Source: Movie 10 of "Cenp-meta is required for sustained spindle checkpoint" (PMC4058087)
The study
The authors film dividing neuroblasts in living third-instar Drosophila larval brains, wild type or lacking Cenp-meta (proposed fly counterpart of vertebrate Cenp-E), to test what this protein does in mitosis and in the spindle checkpoint.

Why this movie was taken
It is the wild-type control for following cyclin B, used as a live readout of APC/C activity. Top left: GFP-cyclin B (green). Top right: RFP-Rod (red), a kinetochore marker the authors use to time nuclear envelope breakdown and anaphase onset. Bottom left: merge. Bottom right: clock in minutes, from -1.32 to 8.91; time zero is probably nuclear envelope breakdown, but this is not stated. Spinning-disk confocal, maximum projections of seven 1-µm steps, one frame every 20 s, 21°C. No scale bar is visible in the two frames checked. Neighbouring cells may be in view.

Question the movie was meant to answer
Does the amount or location of GFP-cyclin B change during mitosis in a wild-type neuroblast, and if so when, relative to what the kinetochores do?

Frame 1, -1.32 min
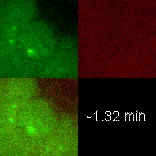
A larval brain neuroblast, a stem cell that divides asymmetrically, appears to be in prophase, with cyclin B intact and already inside its nucleus. Cyclin B activates Cdk1, the kinase that drives and maintains mitosis. From other work, unattached kinetochores recruit Rod, part of the RZZ complex, which brings in dynein and Mad1-Mad2. The resulting checkpoint signal restrains APC/C-Cdc20. Once all kinetochores attach to spindle microtubules, the restraint lifts and APC/C marks cyclin B and securin for destruction, allowing sister chromatids to separate and the cell to exit mitosis. GFP-cyclin B therefore reports APC/C activity, while RFP-Rod shows the kinetochores against which to time it.

At -1.32 min, GFP-cyclin B fills a rounded body at the tissue edge, slightly brighter than the cytoplasm around it. This is most likely the nucleus rather than the whole cell: in the study's mutant film a similar body, with centrosomes on its rim, fills with cyclin B just before time zero. In human cells too, cyclin B1 moves from centrosomes into the nucleus before the envelope breaks down (PMC6446853). A strong focus over this nucleus is probably a centrosome, seen in projection; two smaller foci outside the cell probably belong to a neighbour. RFP-Rod forms no kinetochore spots, consistent with an intact envelope. This frame gives the starting cyclin B level for later comparison.

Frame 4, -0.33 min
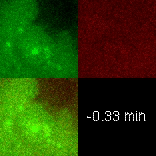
The neuroblast is in late prophase, with cyclin B concentrated in its nucleus and not yet being destroyed. Nuclear GFP-cyclin B is most distinct at about -1 min, when the nucleus stands out as a round, sharply bounded body brighter than the cytoplasm; by -0.33 min it has dimmed relative to neighbours, so its contents may be starting to leak out. Nuclear Cdk1-cyclin B is known to phosphorylate lamins and nuclear pores, which prepares the envelope for breakdown. The general brightening in the last frame is shared by neighbours, so it is not evidence of new synthesis.

The probable centrosome keeps its strong focus, and a more diffuse cyclin B patch now stands out beside it, within the nuclear outline. The patch may be cyclin B gathering on chromosomes or kinetochores; a second centrosome lying over or under the nucleus could also explain it.

RFP-Rod still forms no convincing kinetochore spots, so Rod loading and full envelope breakdown are not yet evident.

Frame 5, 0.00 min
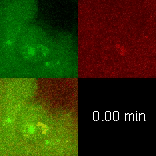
The neuroblast's kinetochores are now loading Rod while its nuclear cyclin B pool fades, which together support reading time zero as nuclear envelope breakdown, although the envelope itself is unlabelled. Within 20 s, RFP-Rod has gone from no convincing spots to a short, clumped arc beside the probable centrosome. Loss of the nuclear barrier probably lets cytoplasmic RZZ reach kinetochores that still lack stable microtubule attachments.

GFP-cyclin B forms a matching arc that overlaps Rod, so some of it is at or very near the kinetochores. Bleed-through from GFP is unlikely, because the brighter centrosomal focus has no Rod counterpart. In human cells, cyclin B1-Cdk1 is recruited by Mad1 to unattached kinetochores, where it supports checkpoint signalling (PMC6446853); that may be happening here.

The arc arises where the diffuse patch lay, favouring chromosomal cyclin B over a second centrosome. The rest of the nucleus keeps losing brightness, more than the shared dimming of neighbours explains. The nuclear pool is probably spreading into the cytoplasm; nothing here requires APC/C-driven destruction.

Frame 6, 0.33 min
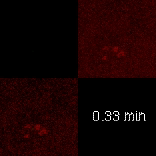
The neuroblast's kinetochores continue to load Rod, as expected soon after envelope breakdown, when many still lack stable microtubule attachment and should sustain the checkpoint. RFP-Rod, confined mainly to one arc 20 s ago, now also marks two clusters on the opposite side of the probable centrosome's last position, one of them barely hinted at before. Rod has probably reached more chromosomes, though kinetochores moving or coming into focus could contribute. The clusters flank that position, so the chromosomes are not simply beside the focus as the earlier note implied; the centrosome may lie above or below them in this projection.

Cyclin B cannot be assessed here. GFP-cyclin B vanishes from the neuroblast and all its neighbours at once, leaving barely a speck near the former focus. APC/C acts within individual mitotic cells and would not empty the whole tissue in 20 s, so a missed or weak GFP exposure is the likely cause, not cyclin B destruction.

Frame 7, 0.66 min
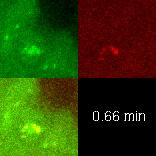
The neuroblast still holds its cyclin B in early mitosis, but no longer as a nuclear pool: the round, brighter nucleus has disappeared, and cyclin B outside the spindle region is now even and dimmer than in neighbours. The nuclear barrier has therefore probably gone, letting this pool spread through the cell. GFP-cyclin B returns in the neuroblast and its neighbours together within 20 s, confirming that the blank frame was an acquisition fault, since resynthesis could not be so fast or so synchronous.

GFP-cyclin B also forms an irregular cluster that overlaps the Rod-marked kinetochores on both sides, extending the local association seen at time zero. Its bright middle lies between the kinetochore groups and largely lacks Rod, so this part is probably centrosomal or on the forming spindle. The single focus no longer stands apart, perhaps because centrosome and chromosomes overlap in projection.

RFP-Rod now marks an arched, slightly tighter group, with one strong clump and weaker arms. The chromosomes may be gathering as microtubules capture them, but the shift is small. Rod looks stronger, yet its background also rises, so further loading is uncertain.

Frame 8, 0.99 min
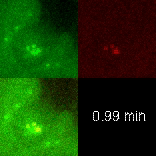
The neuroblast's chromosomes are probably gathering as spindle microtubules capture them, while cyclin B remains present and partly concentrated at kinetochores. RFP-Rod has gone from a broad arch with an outlying spot to a tighter group: one main clump and two smaller ones. The outlier is gone from its former place; its kinetochores may have been carried inward, left the imaged depth, or faded below detection. Rod looks dimmer, but its background drops too, so this does not show dynein-driven stripping of Rod from attached kinetochores.

GFP-cyclin B now resolves into discrete spots, and both smaller Rod clumps have a cyclin B counterpart. Because the spots changed arrangement together with Rod, this strengthens the case for kinetochore-associated cyclin B. Some cyclin B beside the main clump still lacks Rod and may be centrosomal or spindle-bound.

Cytoplasmic cyclin B dims slightly, as it does in neighbours, so APC/C-driven destruction is not evident; the checkpoint is probably still active.

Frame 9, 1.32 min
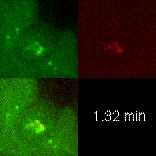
The neuroblast's chromosomes are probably still being captured and rearranged by the spindle in prometaphase, with the checkpoint likely active. Over these 20 s the three separate RFP-Rod clumps become a nearly continuous arch, still heaviest at one end and trailing into weak signal at the other. The arch is no narrower than before, so the gathering suggested in the last note has not progressed steadily; kinetochores moving or overlapping differently in projection could explain both arrangements. Rod persists at kinetochores, with no spread along the spindle to suggest dynein-driven stripping.

GFP-cyclin B follows the new arch, including its faint arm, which further supports kinetochore association. A bright cyclin B patch beside the heaviest Rod clump remains largely Rod-free and is probably a centrosome or spindle pole.

Cytoplasmic cyclin B dims again in the neuroblast, but neighbours dim as well, so destruction by APC/C is still not evident.

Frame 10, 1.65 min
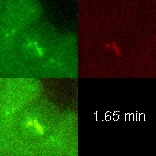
The neuroblast's chromosomes are still being rearranged in prometaphase and are now mostly strung out along one line. Over 20 s the near-continuous RFP-Rod arch resolves into a narrow, straight bar and a smaller separate clump. The bar could be an early metaphase plate seen edge-on, or kinetochores and their Rod lying along a spindle seen lengthwise. No pole is visible to decide between them, but in the study's wild-type Rod film, Rod lies along the spindle's length before anaphase, so the bar alone is not evidence of alignment. The clump lies off its line, so some chromosomes are probably still out of place.

GFP-cyclin B takes on the same bar-and-clump layout, again supporting kinetochore association. The Rod-free cyclin B patch beside the heaviest clump no longer stands apart. If it was a centrosome, it may have moved, changed depth or been hidden by the bar; the earlier centrosome or pole assignment is therefore less secure.

Cytoplasmic cyclin B shows no further loss relative to neighbours. Together with persistent kinetochore Rod, this fits a checkpoint still restraining APC/C.

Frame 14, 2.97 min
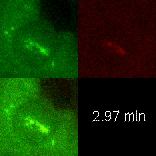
The neuroblast is still in prometaphase, with its kinetochores and cyclin B drawn into one longer, narrow band that probably follows the spindle. RFP-Rod's straight bar and off-line clump merge, though the former clump end is still uneven and forked in GFP-cyclin B. The band spans about half the cell's width and has peaks of Rod toward its two ends, which fits kinetochores and Rod spread along a spindle seen lengthwise at least as well as a single edge-on plate; metaphase alignment is therefore not shown. The band also tilts by about 20 degrees, mostly in the last 20 s, suggesting a rocking spindle, though chromosome rearrangement could look similar.

GFP-cyclin B follows the Rod band throughout, so its local association survives this reorganisation. Rod dims along with its background, so shedding by dynein as kinetochores attach is plausible but not shown. Cytoplasmic cyclin B is lower in the neuroblast than in some neighbours, but that contrast existed before and has not grown; APC/C-driven destruction is not evident.

A Rod-free cyclin B focus persists near the cell margin, beyond one end of the band but detached from it, and is more likely a neighbour's centrosome.

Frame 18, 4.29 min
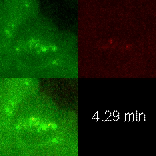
The neuroblast now shows a bipolar spindle, and its kinetochores are probably shedding Rod as they attach to microtubules, a step toward silencing the checkpoint. GFP-cyclin B foci appear at both ends of the former band, probably the two spindle poles. Because the band's ends run smoothly into these poles, it most likely lay along the spindle rather than being a plate seen edge-on. The axis swings by almost 30 degrees over this interval.

RFP-Rod becomes two small clumps, one central and one close to the nearer pole, and a faint streak emerges from about 3.6 min, running from the central clump toward the other pole. This fits dynein carrying Rod along kinetochore fibres toward the poles, although the clump near a pole could also be a chromosome not yet aligned. The Rod background falls in the last 20 s, exaggerating the final dimming, but the break-up and streak came earlier.

GFP-cyclin B stays strong in the middle, where there is now little Rod, which suggests it marks spindle fibres or chromosomes as well and does not depend on Rod alone. Cytoplasmic cyclin B shows no loss relative to neighbours, and no chromatid separation is evident, so APC/C-driven destruction is still not shown.

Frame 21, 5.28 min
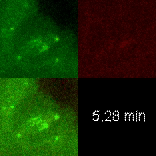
The neuroblast is probably completing chromosome alignment and silencing its checkpoint, as Rod leaves the kinetochores along spindle fibres. RFP-Rod's two compact clumps are replaced at 4.62 min by patches on both sides of the chromosome region, one close to a pole. By 5.28 min only weak signal remains, mainly a diffuse streak between the central cyclin B cluster and the other pole. This strengthens the case for dynein-driven stripping, since bleaching alone would not redistribute Rod.

The spindle also turns by roughly 25 degrees, as both polar cyclin B foci shift in opposite directions around the cluster while the neighbour's focus barely moves. The poles separate slightly, through elongation or tilting into the imaging plane. The cluster now lies obliquely across their axis, more like a metaphase plate than the earlier band, which probably included spindle.

Central GFP-cyclin B becomes patchier and dimmer, but both poles stay marked and neighbours dim too. APC/C may be starting to act, but cyclin B destruction is not yet clear, and no chromatid separation is evident.

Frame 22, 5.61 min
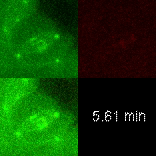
The neuroblast appears to be holding a metaphase-like spindle while the last Rod leaves its kinetochores, so its checkpoint is probably being silenced but anaphase has not begun. RFP-Rod's diffuse streak resolves into two faint patches, one at the chromosome region and one almost at the nearer pole's cyclin B focus. This fits dynein carrying Rod poleward along kinetochore fibres, though the signal is close to noise and its background also falls.

The spindle's turn has paused: both polar foci shift slightly the same way, with their axis and separation nearly unchanged. The central GFP-cyclin B cluster still lies obliquely across that axis, about midway between the poles, and does not split toward them.

GFP-cyclin B brightens in the neuroblast and its neighbours together, so this is not new synthesis. The central cluster gains less than the rest, however, so relative to neighbours it has dropped by about 15%, while the cytoplasm and poles hold their level. Cyclin B may be starting to leave the chromosomes or spindle as kinetochores attach, or the cluster may be spreading in depth; with the cytoplasm unchanged, this is not evidence of general APC/C-driven destruction.

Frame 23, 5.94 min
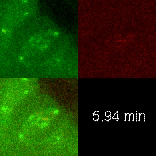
The neuroblast still appears to be in a metaphase-like state, with little Rod left at its kinetochores and cyclin B present at both poles. The spindle's turn resumes: the polar GFP-cyclin B foci move in opposite directions, rotating the axis by roughly 9 degrees without changing their separation. This suggests the spindle is swinging as a unit, perhaps through cortical pulling on astral microtubules, rather than elongating in anaphase.

RFP-Rod forms a faint short line at the chromosome region with weak patches toward the nearer pole, consistent with continued poleward stripping. However, its background rises and the signal is close to noise. No two kinetochore groups separate toward the poles.

The central cyclin B cluster loosens into weaker spots and again loses brightness beyond the dimming of neighbours, while both poles and the cytoplasm do not. This is a selective loss from chromosomes or spindle, by local destruction or by release as kinetochores attach; human cyclin B1 is known to leave kinetochores on attachment (PMC6446853). In fly embryos loss begins at the poles, a pattern not evident here. General APC/C-driven destruction remains unproven.

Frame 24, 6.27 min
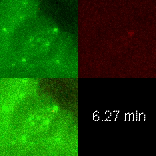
The neuroblast still looks metaphase-like, with almost all detectable Rod cleared from its chromosomes, so checkpoint signalling is probably very weak. The faint RFP-Rod line at the chromosome region disappears, leaving one compact spot just inside the nearer pole's cyclin B focus. Rod had already appeared as weak patches toward this pole, so dynein delivering the last Rod along kinetochore fibres is the simplest reading. A lagging chromosome near the pole, with kinetochores still carrying Rod, could look the same, so full alignment is not certain.

The spindle keeps swinging by another 9 degrees or so, as its polar foci move in opposite directions. Their separation grows only by a few percent, within the scatter of earlier frames, so this is not convincing anaphase elongation.

GFP-cyclin B persists at both poles, but its central cluster thins into separate spots, continuing the loosening of the last interval. The spots still spread mainly across the spindle rather than forming two sets moving poleward. Local cyclin B loss is becoming more plausible, but cytoplasmic signal shows no clear fall relative to neighbours.

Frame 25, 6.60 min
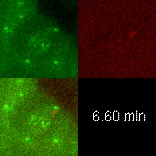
The neuroblast remains in a metaphase-like state, with checkpoint signalling probably weak but not shown to be off. The RFP-Rod spot near one pole has become a short streak pointing toward the chromosomes. This fits dynein carrying Rod along a kinetochore fibre, but the signal has come no closer to the pole in 20 s, so a chromosome near the pole with incompletely attached kinetochores remains possible. Such a chromosome could delay anaphase. A faint Rod speck at the chromosome region is near noise, as the Rod background also rises.

The spindle's swing slows to roughly 4 degrees, with mainly the far pole moving. Pole separation shrinks slightly, so the previous small increase was scatter rather than anaphase elongation.

Central GFP-cyclin B forms two loose groups lying mainly across the spindle axis, so they are not chromatids parting toward the poles. Cyclin B persists there and at both poles. Its cytoplasmic dimming is shared by neighbours, leaving APC/C-driven destruction unproven.

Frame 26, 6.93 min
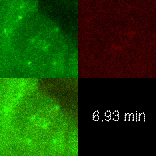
The neuroblast may be starting to destroy its cyclin B, although its spindle remains metaphase-like. Cytoplasmic GFP-cyclin B brightens less than in neighbours and, relative to most of them, is now roughly a tenth below the level it had held for several minutes. Central cyclin B is down to about half its level at 4-5 min. The nearer pole also weakens. A shift in focus could contribute, but a loss reaching the cytoplasm is the first hint here that APC/C has become active throughout the cell.

Rod has not left the chromosome region for good. A short, faint RFP-Rod line appears there, mainly on the far-pole side, as the streak near the other pole thins. The Rod background falls meanwhile, so the line is unlikely to be only noise. It could be Rod moving along kinetochore fibres toward the far pole, or kinetochores coming into focus. If some kinetochores still carry Rod, cyclin B loss has begun before Rod is fully cleared.

Central GFP-cyclin B still lies across the spindle without splitting, and the poles lie no farther apart, so chromatid separation is not shown.

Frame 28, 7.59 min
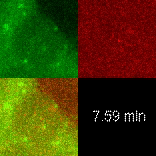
The neuroblast is now probably destroying cyclin B throughout the cell, which indicates that APC/C is active. Relative to neighbours, the cytoplasm has lost roughly a quarter of the level it held up to 6.27 min, and the central GFP-cyclin B cluster fades at 7.26 min and is nearly gone by 7.59 min. Bleaching or an exposure change should affect all cells alike, so selective proteolysis is the better explanation, though a focal shift could contribute.

Both poles keep a cyclin B focus. The tissue-edge focus is about half as strong as a minute earlier, while the deeper one is little changed, so the poles are losing cyclin B later than the chromosome region. This does not follow the pole-first pattern of fly embryos, but in cultured fly S2 cells the centrosomal pool is also the most resistant to degradation (PMC6706241).

RFP-Rod's faint line gives way to small scattered spots, but its rising background prevents comparing amounts. The spots do not form two sets moving poleward, and the poles separate by only a few percent, so anaphase is not yet shown. Cyclin B loss thus starts before any visible chromatid separation.

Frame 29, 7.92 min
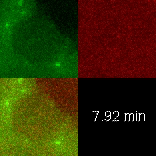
The neuroblast is now clearly destroying its cyclin B, so its APC/C is active and its checkpoint has probably been switched off. GFP-cyclin B at both spindle poles falls by more than half within 20 s, leaving only traces, and the cytoplasm darkens further until the whole cell stands out as a dim disc among brighter neighbours. Neighbouring cells keep their cyclin B foci, one even brightening, so bleaching or weak exposure cannot explain the loss. A focal shift could contribute to the foci vanishing, but not easily to the cell-wide contrast. Cyclin B at the chromosome region went first and the polar pools last, perhaps because polar cyclin B is less accessible to APC/C.

Falling Cdk1 activity should now favour mitotic exit, while parallel securin destruction would free separase. RFP-Rod shows only a few faint spots near noise. They hint at two sets with a gap between them along the spindle axis, so chromatids may already be parting, but this is too weak to show anaphase. With the polar foci almost gone, spindle elongation can hardly be followed.

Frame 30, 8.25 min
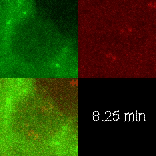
The neuroblast is now in anaphase, with its sister chromatids moving apart while its cyclin B is still being destroyed. RFP-Rod marks two separate kinetochore groups, one near each former pole, more than half a cell width apart and with a clear gap between them. The Rod background falls, which helps reveal them, but noise would not form two opposed groups along the spindle axis. Such a wide gap probably took longer than 20 s to open, so anaphase may already have begun by 7.92 min, hidden by weak Rod signal.

GFP-cyclin B drops again in the cytoplasm relative to neighbours, by roughly 15%, and is absent from the kinetochores and poles. Visible cyclin B loss therefore starts before visible separation and continues through it, as expected if APC/C also removes securin and frees separase. In other fly cells cyclin B likewise goes on being degraded during anaphase (PMC6706241).

Rod on separating kinetochores is normal: in the study's other wild-type film, Rod stays on them throughout anaphase. Cyclin B destruction probably keeps this Rod, or lost sister tension, from reviving the checkpoint; mouse oocytes with non-degradable cyclin B do reactivate it (PMC3969274).

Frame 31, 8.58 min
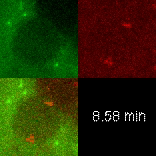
The neuroblast's sister chromatids are still being pulled apart in anaphase, with most of its visible cyclin B gone. The two RFP-Rod kinetochore groups move outward by similar amounts, and their separation grows by about a third in 20 s, to roughly four-fifths of the cell's width. Because both already lay near the former poles, the poles are probably moving apart too (anaphase B), although they can no longer be seen.

Each group is also more compact and brighter, with no rise in Rod background. Kinetochores are probably clustering near the poles, perhaps with more Rod loading.

GFP-cyclin B falls slightly further across the cell and does not return to kinetochores or poles, while neighbours keep sharp foci, so APC/C activity probably persists. No cleavage furrow is evident.

At this pace, the gap at 8.25 min would have needed about a minute to open; the study's other wild-type film also needs about that long from first splitting to compact, well-separated groups. Chromatids therefore probably began to part between about 7.3 and 7.6 min. The first cytoplasmic loss, near 6.9 min, would still come before separation, but much of the loss would overlap it.

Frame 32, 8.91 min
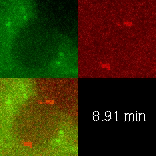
The neuroblast is in late anaphase, still pulling its sister chromatids apart, but more slowly. The RFP-Rod groups separate by about a sixth, versus a third in the previous 20 s. The deeper group makes most of this movement, while the tissue-edge group barely advances. It may be nearing the cortex, or the spindle may be elongating asymmetrically, as fly neuroblasts are known to do in anaphase; tilt or drift could also contribute. Both groups stay compact and Rod-positive, but rising background leaves further Rod loading uncertain.

GFP-cyclin B remains low throughout the cell, with a further slight loss at most, and is absent from both kinetochore groups, while neighbours keep their foci. There is no sign of recovery, so APC/C probably remains active as Cdk1 activity falls. No furrow or unequal daughters can be seen before the movie ends.

Overall, cyclin B enters the nucleus, spreads through the cell near time zero and gathers at kinetochores and poles. The chromosome-region pool starts to weaken at about 5 to 5.6 min. The cytoplasm loses cyclin B from about 6.6 to 6.9 min until the end, reaching little more than half its metaphase level relative to neighbours, and the poles lose theirs by 7.9 min. Separation is first clear at 8.25 min, although it probably began up to a minute earlier.

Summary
Cyclin B-Cdk1 holds the neuroblast in mitosis while unattached kinetochores, loaded with Rod, are known to restrain APC/C. Before time zero, GFP-cyclin B fills what is most likely the nucleus and marks a probable centrosome, with no visible kinetochore Rod. At 0 min Rod appears on kinetochores while the nuclear cyclin B pool disperses, probably as the envelope breaks down, and some cyclin B gathers with Rod. Both then form a band that most likely lies along the spindle, whose two poles are visible from about 4 min. Rod mostly leaves from 4 to 5.3 min, partly in streaks toward the poles that suggest dynein transport, although weak signals recur later. Cyclin B at the chromosome region begins to fade at about 5 to 5.6 min, while the cytoplasm and poles hold their level until after 6.3 min. From about 6.6 to 6.9 min the cytoplasm also loses cyclin B relative to neighbours, and the poles lose theirs by 7.92 min, indicating APC/C activity. Rod marks two separated kinetochore groups at 8.25 min, and these move apart until 8.91 min while cyclin B still declines. No furrow is seen.

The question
Yes, both amount and location change. Cyclin B leaves the nucleus around time zero, gathers at or beside Rod-positive kinetochores (0–2.97 min; shown at 0.99) and remains near chromosomes and poles after most Rod leaves (5.28). Its amount in the cytoplasm, relative to neighbours, is steady from about 1 to 6.3 min, has started to fall by 6.93, is down by roughly a quarter at 7.59 and by nearly half at 8.91. This follows most Rod clearance. It starts before kinetochore separation, which is first clear at 8.25 min but, judged from its speed, probably began at about 7.3 to 7.6 min; loss and separation then overlap. Brightness fluctuates from frame to frame, so only comparison with neighbours is meaningful, and focal shift could contribute. This is one cell.

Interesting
1. Cyclin B tracks Rod-positive kinetochores early, persists centrally once Rod is mostly gone, then weakens there for about a minute or more before the cytoplasm does. It may leave chromosomes or spindle as kinetochores attach, or be destroyed there first. The order is fairly secure, its cause is not; in the mutant film the central pool persists for over 14 min, so bleaching is unlikely to explain it. Imaging a non-degradable cyclin B with a stable kinetochore marker would separate release from destruction.

2. Cyclin B fades from the chromosome region before the poles, unlike the pole-first loss described in fly embryos but like S2 cells, where the centrosomal pool resists degradation longest (PMC6706241). Here polar cyclin B is nearly gone by 7.92 min, around the start of anaphase, earlier than in S2 cells, where it lasts well into anaphase. Confidence is moderate. Measuring each pool in many cells would help.

3. The spindle axis turns steadily by about 50 degrees between 4.29 and 6.93 min, then stops as cyclin B falls. Cortical dynein may be aligning it with neuroblast polarity before anaphase. The rotation is secure in projection, its cause a guess. Labelling apical polarity proteins and disrupting Mud or Pins would test it.

